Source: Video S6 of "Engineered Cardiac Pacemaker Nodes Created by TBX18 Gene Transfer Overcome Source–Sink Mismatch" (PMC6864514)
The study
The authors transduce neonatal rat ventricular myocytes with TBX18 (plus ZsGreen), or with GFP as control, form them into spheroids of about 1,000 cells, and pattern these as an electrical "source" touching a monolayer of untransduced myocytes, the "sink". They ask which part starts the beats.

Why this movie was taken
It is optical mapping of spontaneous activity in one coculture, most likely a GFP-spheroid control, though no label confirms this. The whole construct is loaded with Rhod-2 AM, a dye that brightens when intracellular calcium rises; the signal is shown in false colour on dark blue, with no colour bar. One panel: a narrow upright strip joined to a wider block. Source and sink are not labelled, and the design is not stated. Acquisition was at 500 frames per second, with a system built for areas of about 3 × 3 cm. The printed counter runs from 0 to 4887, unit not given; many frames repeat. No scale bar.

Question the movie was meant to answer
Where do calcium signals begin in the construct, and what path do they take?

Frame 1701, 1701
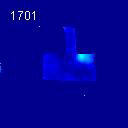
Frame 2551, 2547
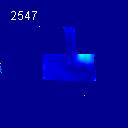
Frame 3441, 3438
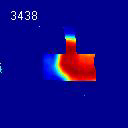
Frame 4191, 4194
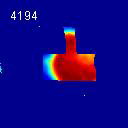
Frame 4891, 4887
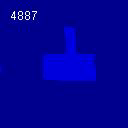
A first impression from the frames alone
Raised diastolic calcium builds up in an interior patch of the far block, not at the last-fired edge. Seen: just before the front arrives late in the movie (3771, 3915, 4050, and ahead of the front at 3438), Rhod-2 is slightly raised in the far half of the block. The highest part is a diffuse interior patch, not the far edge, which fires last. At 423 the same tissue is near the floor. Inference: if this were only leftover calcium from late activation, the edge should be highest. An interior maximum points to local slow removal, sarcoplasmic leak, or a subthreshold diastolic rise, possibly a latent second pacemaker captured before it fires. My notes described incomplete clearing but not this location. The contrast is faint and close to compression limits.

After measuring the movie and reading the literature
Late calcium patch is probably baseline drift
A faint interior patch of the heart-cell sheet does glow more between beats as the movie runs, but its peaks brighten too and its signal falls just as fast, so a slowly drifting background is more likely than calcium failing to clear or a hidden second pacemaker.

The decisive tests, raw fluorescence, a ratiometric dye and silencing the focus, cannot be run on a false-colour movie. What follows says which reading the pixels favour in this one construct.

The first reader saw something real. Signal left between beats grows in the far half of the block, and its late maximum is inside the tissue, not at the far edge that fires last. The patch rises from about 10 to 32 on a 0-255 scale and the edge from 7 to 20, while strip tip and focus fall slightly. The rise is nearly linear through all 40 beats rather than late.

The proposed biology is not supported. If calcium were removed more slowly, the falling phase should lengthen. Among the 131 pixels with the largest rise, none had a decay constant more than 25% longer; the fitted offset rose instead, by a median of 25 levels. A synthetic slow-removal trace shows that the fit would have caught it. The beat also slows by about 7%, leaving more time to clear. A latent pacemaker should ramp more than its neighbours before the front arrives. The patch did so against the edge in only 2 of 13 late beats, and 40 of 40 beats began at the focus. Whether the patch could pace if released remains untested.

What is seen is an upward float of the waveform. All 732 pixels whose trough rose by more than 10 also gained at the peak. Uneven baseline change also appears in three of four other movies, S5, S7 and S9. S9 has an area climbing to about 100 beside a band moving the other way, which suggests movement, focus, background or dye change; that cause is inferred.

Some results pull the other way. In the strongest risers the peak gained 17 levels against 23 at the trough, the largest peak rise lies outside the patch, and the pixel correlation falls from 0.87 to 0.47 within the rising region. Clipping may explain part of this. S5 matches poorly, with 306 of 476 rising pixels also gaining at the peak, and S8 is unusable because its rate changes.

The reader's logic, that leftover calcium should be highest at the last-fired edge, holds while clearing is under way; the patch stands out only near the floor.

The source paper does not discuss diastolic level in the passages and figures examined, though raw traces from other dishes have sloping baselines. Baseline drift is ordinary in optical mapping. A genuine parallel rise of resting and peak calcium remains possible, at roughly one in six.

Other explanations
1) True slow rise of resting and peak calcium together, kinetics unchanged: about 18%. For: same parallel shift would be seen with a single-wavelength dye; raw traces in Fig 4i (other dishes) show baselines rising in sphGFP and falling in sphGFP-co, which could be either biology or drift. Against: linear, opposite sign at the focus, present in other movies.
2) Slower local removal: about 3%. For: time above half level grew 5.6 to 6.4 samples in the patch. Against: a fixed threshold lengthens with offset; 0 of 131 strongest risers had tau up by more than 25%.
3) Latent pacemaker or diastolic ramp: about 3%. For: a small rise before the front (33-34 to 38). Against: over the last 13 beats this foot is 6.4 in the patch and 8.6 at the edge, and larger in the patch in only 2 of 13; 40 of 40 beats start at the focus and the patch fires 3.3-4.3 samples later. This does not show what the patch would do if the focus were silenced.
4) Compression or colour decoding alone: about 1%; the trend spans 40 beats and far exceeds block steps.

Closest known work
Nearest opened: PMC10487143, review of optical mapping in cardiomyocyte monolayers: baseline deviation is often seen in raw signals because of photobleaching and is removed by fitting. Same: slow baseline change in a cultured sheet. Differs: bleaching is the cause given, while here the sign varies by place; no interior patch described in the passages read. PMC13723642 (opened): Rhod2-AM is non-ratiometric with partial mitochondrial localisation; ratiometric dyes correct motion, loading and bleaching. PMC6864514 (source, opened): same movie, baseline not discussed in passages read. Seen in searches, not opened: PMC10952556, PMC10240081, PMC8080775. Left as new: only the location of the drift in this one dish, which has no demonstrated biological meaning.

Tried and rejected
Slow removal: 0 of 131 strongest risers had tau up by more than 25%, with a synthetic control. Latent pacemaker: foot larger than edge in 2 of 13 late beats, 40 of 40 beats from the focus. Rate-driven incomplete clearing: cycle lengthens. Compression: too small. Per-pixel detrending removes the patch, and puts the edge above it during late clearing (11.7 against 9.1 one sample before the focus upstroke) but slightly below at the next sample (6.7 against 8.8); this is partly circular. My earlier whole-construct rho of 0.89 overstated the match: it partly reflects focus against block, and falls to 0.47 inside the rising region. S8 is confounded by rate.

